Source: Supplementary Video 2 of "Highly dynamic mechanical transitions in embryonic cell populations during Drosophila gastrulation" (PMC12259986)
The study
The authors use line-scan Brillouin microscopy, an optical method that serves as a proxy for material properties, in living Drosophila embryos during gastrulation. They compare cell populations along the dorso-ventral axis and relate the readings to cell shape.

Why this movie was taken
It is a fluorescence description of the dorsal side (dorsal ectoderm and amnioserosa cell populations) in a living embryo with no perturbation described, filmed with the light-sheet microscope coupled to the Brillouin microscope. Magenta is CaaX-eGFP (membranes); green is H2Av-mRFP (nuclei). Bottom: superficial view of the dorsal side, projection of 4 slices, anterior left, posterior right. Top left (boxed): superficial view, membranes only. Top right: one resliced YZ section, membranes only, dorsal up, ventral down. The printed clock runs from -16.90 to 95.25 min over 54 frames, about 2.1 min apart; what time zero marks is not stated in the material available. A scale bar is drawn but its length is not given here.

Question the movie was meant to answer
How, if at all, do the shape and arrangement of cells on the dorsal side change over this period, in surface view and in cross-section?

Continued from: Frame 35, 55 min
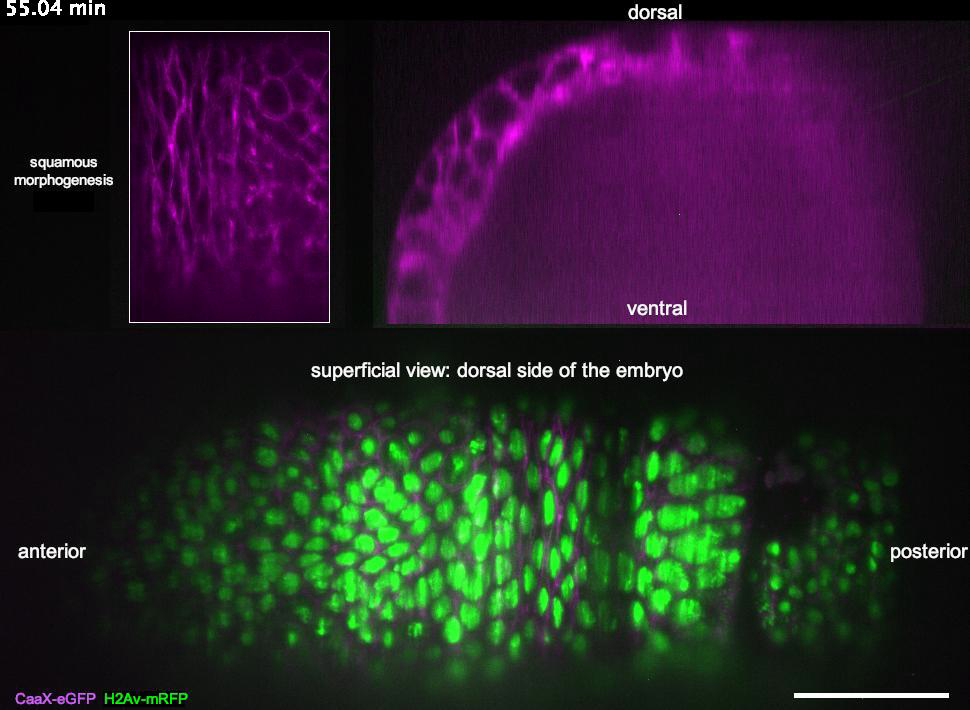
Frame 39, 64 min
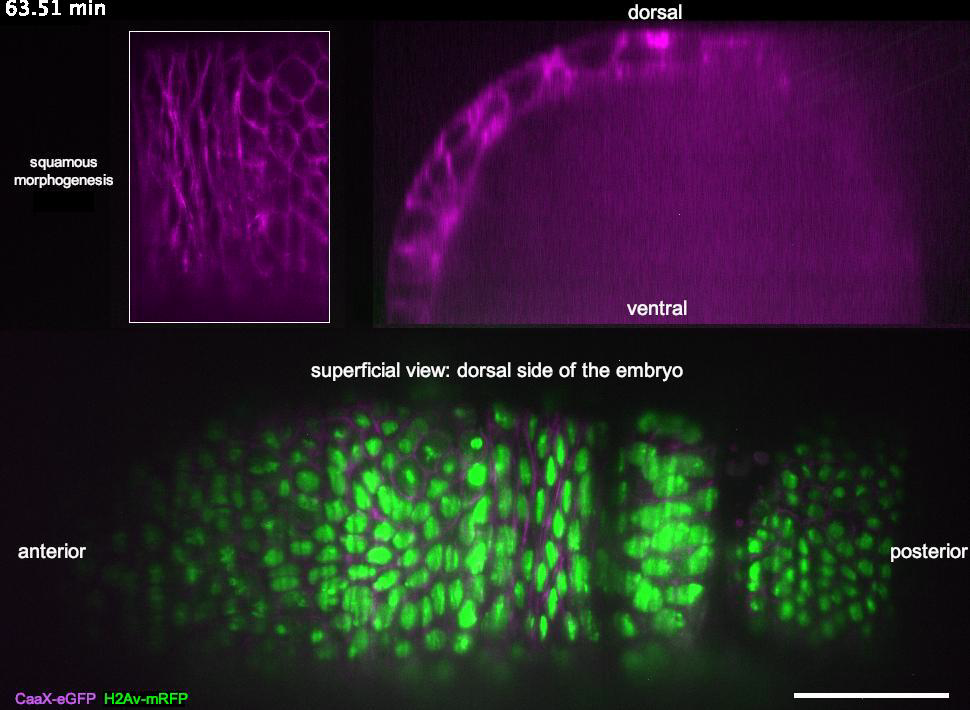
The dorsal epithelium is now thin well beyond the midline, and the trunk has changed its direction of travel. In section, the yolk boundary moves outward beneath the dorsolateral cells, which lose roughly a third of their height. The midline is clearer too, showing a shallow layer with widely separated side walls. The lower flank shortens less, and the lateral wall is now the thickest part, so a dorsal-to-lateral height gradient persists. On the surface, presumptive amnioserosa cells keep long transverse membranes and spindle-shaped nuclei, consistent with flattening while staying elongated across the embryo.

From about 57 min, mid-trunk nuclei drift slowly towards the head, while the head's own backward movement into the cephalic furrow dies away. The posterior tissue is probably now displacing the trunk, though force is not measured here.

The edge of the nuclear rows slows after 59 min, but the small nuclei behind it speed up and gain on it, so the cleft between them narrows. They fill in a continuous field, strengthening the arriving-germband reading. The rows caught between shorten further and look more crowded.

In the head, more cells round up around condensed chromatin, including one beside the cephalic furrow at 59 min. Compact masses appear there afterward, but a division cannot be followed with confidence.

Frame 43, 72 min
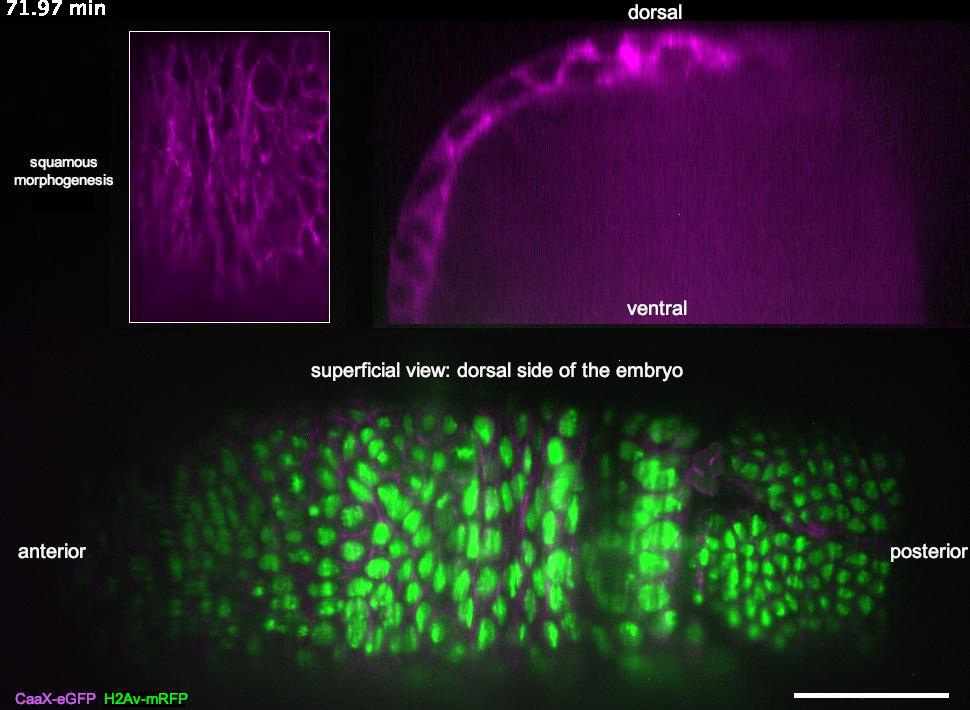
The germband, as I read the small nuclei behind the edge, is now moving forward fast, and the trunk ahead of it drifts towards the head. Small nuclei travel roughly one nucleus-to-nucleus distance every 2 min, their fastest so far, and close much of the cleft that separated them from the nuclear rows. Those rows shorten by over a third, mostly after 66 min, suggesting cells turn inward at the rim.

Mid-trunk nuclei look broader and more spaced as they drift headward at about a third of that speed. Nuclei at the cephalic furrow seam spread apart and the seam loses its sharp line, so partial unfolding, known in other embryos at this stage, could contribute. The boxed view shows a wavier, more open mesh, but it is a fixed window through which tissue passes, so different cells may simply have entered it; I would not call this relaxation. In section, dorsolateral epithelium thins further while the lower flank stays thickest; the midline shows no clear extra thinning.

A midline cleft now divides the small nuclei, perhaps the germband's ventral midline or a gut opening. Membrane-rich rounded bodies lacking evident nuclear signal gather beside it; their identity is uncertain.

Beside the furrow, a compact H2Av-mRFP bar resembles a metaphase plate.

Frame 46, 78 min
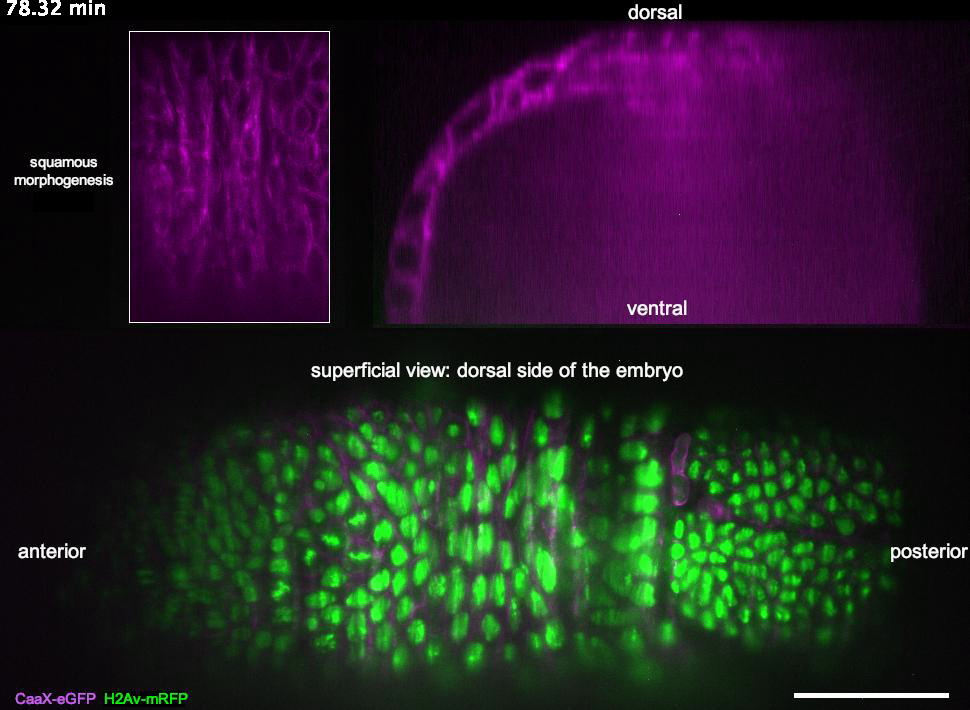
The presumed germband rim closes in on the trunk, and the tissue between them keeps disappearing from the surface. Small nuclei still stream forward by roughly one nuclear spacing every 2 min, about twice as fast as the rim's front edge advances. Tissue therefore piles up or turns inward at the rim, and the rows ahead narrow by roughly half to almost a single transverse file. Inward rolling fits better than compression alone, though the turning cells cannot be followed and the forward limit of the rows is obscured by the fixed dark band. The rounded membrane-rich bodies become elongated in the narrowing cleft, probably squeezed there.

Presumptive amnioserosa keeps transversely elongated nuclei while the whole mid-trunk continues its drift towards the head. The boxed view's membranes look straight and parallel.

In section, the lower flank thins modestly while its cells keep broad interiors, continuing the trend towards cuboidal shape. Blur hides midline height. Near the head, several compact, irregular H2Av-mRFP masses appear, mostly from 76 min, consistent with continuing mitosis.

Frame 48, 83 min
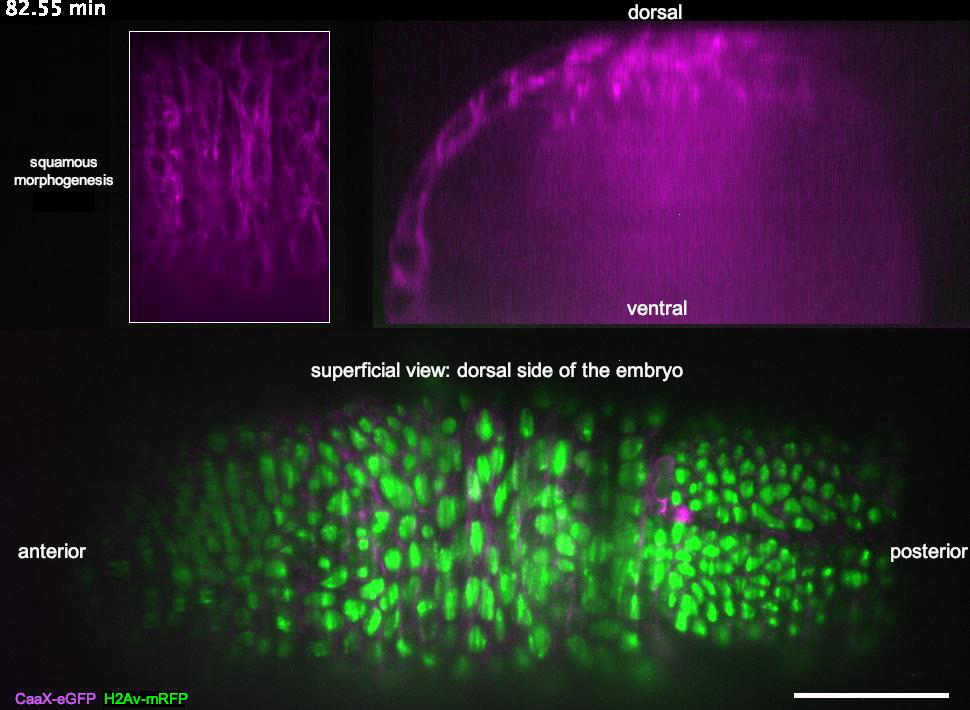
The presumed germband rim has nearly met the trunk, and the tissue between them is almost gone from the surface. Its small nuclei keep streaming forward at close to one nuclear spacing per interval, again faster than the rim's front, while the single file ahead shifts slightly forward, narrows and dims, as expected if these cells are sinking or rolling inward. The rounded membrane-rich body in the cleft shrinks and fades, and a compact CaaX-eGFP patch brightens beside it and travels forward with the surrounding nuclei, perhaps crumpled membrane where the cleft closes.

In section, the midline first shows two bright layers at 80 min, then fragmented membrane reaching deeper by 83 min. Folded or overlapping tissue is probably entering this section, so I would not read it as amnioserosa thickening. Blurred, overlapping nuclei in the posterior trunk fit that idea. The clearly imaged flank continues thinning, although a bulging rounded cell remains low down.

Mid-trunk nuclei stay transversely elongated and still drift towards the head. Condensed H2Av-mRFP masses near the furrow become scarcer but a few persist; no daughters can be traced.

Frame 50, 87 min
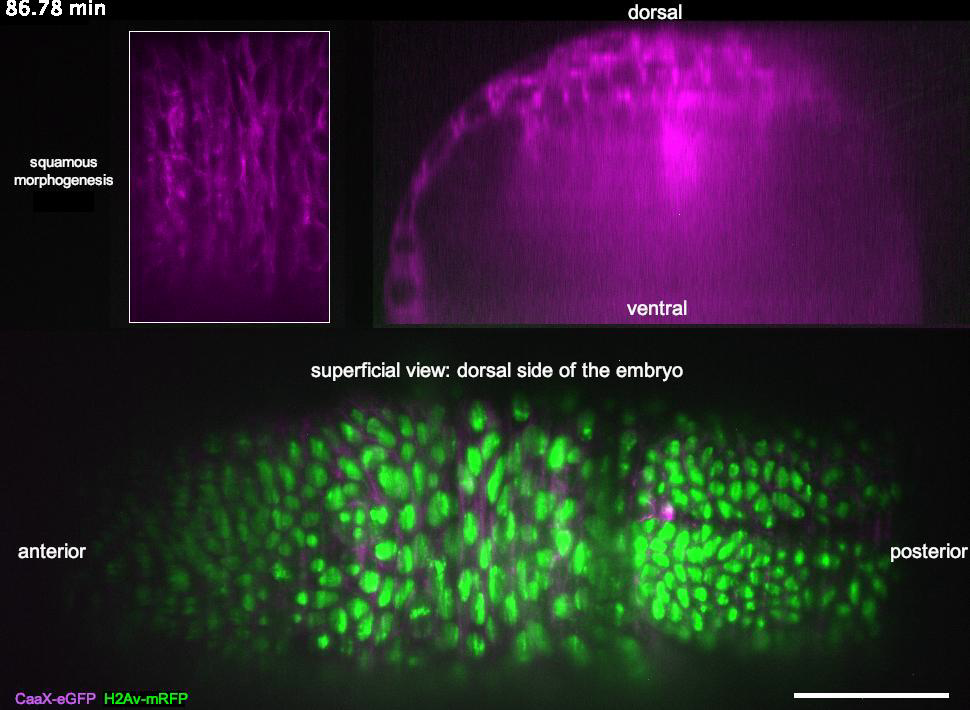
The presumed germband rim replaces the last strip of tissue at the surface, while the section becomes clearly layered at the dorsal midline. The rim's small nuclei keep streaming forward, though more slowly than before, and the single file ahead dims by 85 min and is nearly gone by 87 min, leaving blurred nuclei that are probably sinking, covered or shadowed by the fixed dark band. The membrane-rich body in the cleft disappears. The CaaX-eGFP patch persists, moving forward with the rim and only slightly dimmer, as if this part of the cleft is closing.

In section, two membrane layers joined by short walls now extend farther down the flank. This strengthens my reading that folded or advancing tissue is entering the section, though taller germband cells in the plane could look similar. A compact membrane body beneath the flank side of this region at 85 min has faded by 87 min. Meanwhile, CaaX-eGFP signal intensifies into a column beneath the midline; this could be membrane deep in the midline cleft or internalized gut, and its lower end is too diffuse to measure.

The flank beyond this layered region thins to a narrow sheet, except for rounded cells low down. Mid-trunk nuclei stay transversely elongated, so presumptive amnioserosa has not visibly reorganized at the surface.

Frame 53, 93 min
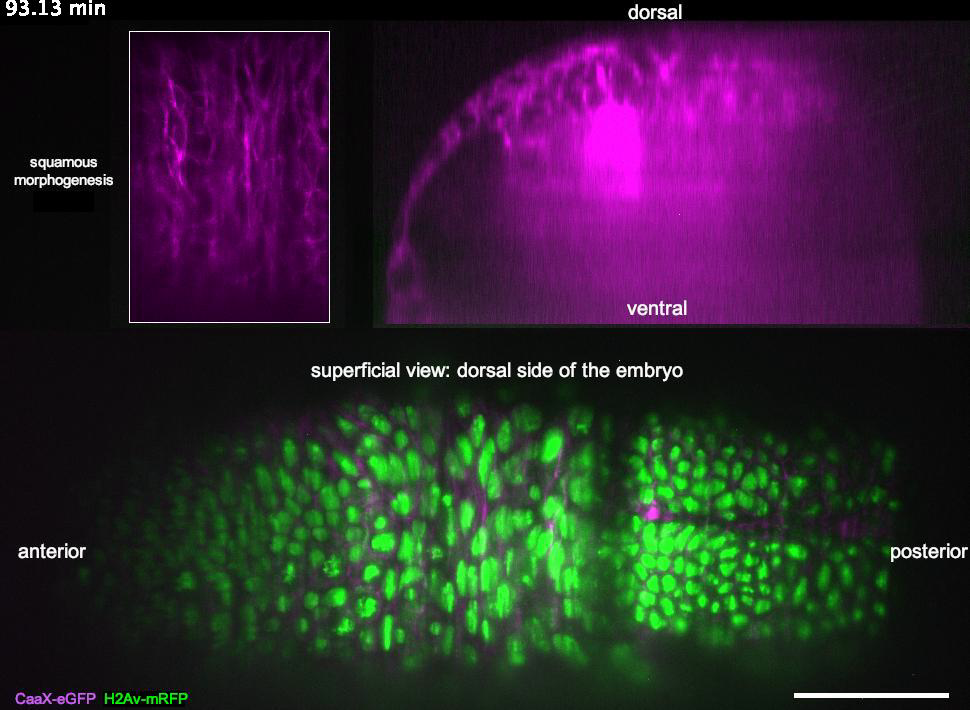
The advancing posterior tissue has probably reached the sectioned plane, while the rim's front edge at the surface nearly stalls. In section, the layered dorsal region stays thick, and a compact, intense CaaX-eGFP mass appears at 91 min, off the midline towards the imaged flank, and enlarges by 93 min. It lies at the same distance from the midline as the surface CaaX-eGFP patch, so it may be the same cleft-associated structure carried into the plane rather than newly made. It could be internalized posterior midgut, perhaps with pole cells, or membrane crowded at the closing cleft; its straight sides and saturation make its true size unreliable. On the flank beyond, the sheet creeps down: cells low on the wall lose roughly half their height, leaving only the lowest visibly thick.

At the surface, germband nuclei still move forward, but at about half their earlier speed, and the rim's edge advances even less. Its nuclei become rounder, perhaps as that tissue settles, and the last blurred nuclei ahead of it fade further. The CaaX-eGFP patch persists and moves forward with them.

Presumptive amnioserosa keeps transversely elongated nuclei and long membranes, some enclosing wider, lens-shaped outlines. Clumpy H2Av-mRFP nuclei near the former furrow suggest that mitosis may not have finished there.

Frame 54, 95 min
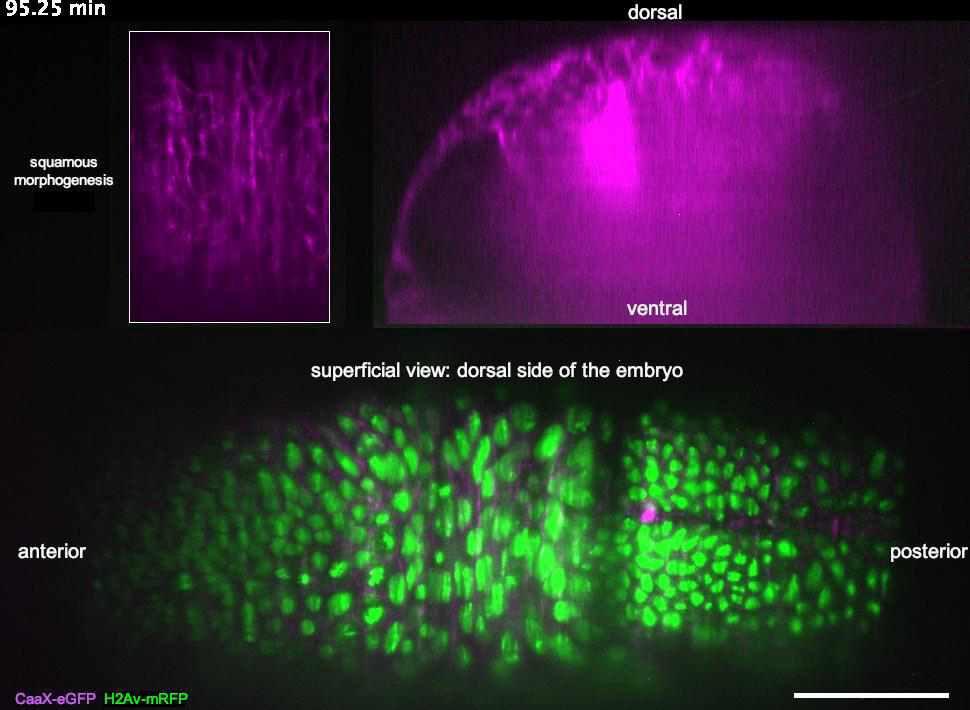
The dorsal tissue ends the movie still remodelling, with only small advances over this last interval. The presumed germband rim creeps slightly forward, carrying the CaaX-eGFP patch with it, and a few faint, blurred nuclei remain in the narrow gap ahead. In section, the compact membrane mass now tapers upward to meet the layered dorsal tissue, as might happen if internalized tissue joins a closing cleft, though saturation prevents identifying it. The flank sheet stays thin.

Presumptive amnioserosa nuclei remain transversely elongated and still drift slightly towards the head. The boxed view shows more cross-connections between long membranes, but tissue is passing through this fixed window, so I would not call it relaxation. Several clumpy H2Av-mRFP masses persist near the former furrow, consistent with ongoing mitosis there.

Overall, columns that started at equal height grew until about 20 min, then thinned everywhere, fastest dorsally and last on the lower flank. Most of the clearly imaged flank ends at roughly an eighth of its greatest height. Surface cells meanwhile elongated across the embryo. Late layering leaves the final midline thickness unresolved.

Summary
The dorsal epithelium remodels itself while neighbouring tissues fold and push against it. Lateral membranes grew inward, building similar columns; cells kept heightening after the annotated end of cellularisation, to about 15-17 min on the lower flank and 19-21 min dorsally. A probable cephalic furrow formed anteriorly from about 6 min and a presumed dorsal fold behind the mid-trunk; the trunk between them lost over half its length from 19 to 40 min. Thinning began near 20-25 min, was fastest at the midline from 32-40 min, and peaked on the lower flank at 49-57 min. Mid-trunk cells, presumptive amnioserosa, elongated across the embryo. In other work, such cells elongate autonomously with microtubule bundles and align under confinement (PMC11234378); neither was tested here. Head tissue kept moving into the furrow until about 57 min, and head cells rounded around condensed chromatin from about 42-44 min. From about 57 min, the mid-trunk drifted headward. The presumed germband's small nuclei moved fastest at about 61-78 min, then slowed, and the nuclear rows ahead of them disappeared by about 87 min, probably by rolling inward. From 80 min, layered tissue, probably folded or arriving germband, entered the section.

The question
Partly answered. In cross-section, equal columns (-17 min) roughly double in height by 20 min, then shorten and broaden in a graded way. By 49 min, cells beside the midline keep less than half their peak height and the lowest flank about 70%; by 95 min most of the flank is a sheet roughly an eighth of its peak height. In surface view, compact polygons become larger, transversely elongated cells with spindle-shaped nuclei (32-55 min), which largely persist to 95 min. Arrangement changes too, through furrowing, compression from both ends, then headward drift. Without a fate marker, the amnioserosa-ectoderm border is inferred. Basal glow blurs midline heights around 11-49 min, and layering hides final midline thickness. The section and boxed view are fixed while tissue moves through them, so they do not follow the same cells; volume, neighbour exchange and cause remain open.

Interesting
Dorsal cells gain about half in height, and flank cells about a third, after the "end of cellularisation" annotation. Late membrane delivery or lengthening of closed cells could explain this. Confidence is fairly high for the gain, lower for its cause. A basal furrow marker such as Sqh, with segmented cell volumes, would separate them.

Germband nuclei stream forward about twice as fast as the rim's front edge, while the nuclear rows ahead vanish and the mid-trunk drifts headward. Cells probably roll under at the rim and also push the trunk. A fixed dark band, probably shadow, hides where the rows end in front, so the route is uncertain; photoconverting the rows and following them in depth would show it.

Membrane-rich bodies without evident nuclei lie in the posterior cleft, a CaaX-eGFP patch follows from about 78 min, and an intense mass appears in section at 91 min at the patch's own distance from the midline. They could be related: closing gut, pole cells or crowded membrane. Confidence is moderate that patch and mass are one structure, low on identity, given saturation. Vasa labelling and unsaturated full-depth stacks would test it.

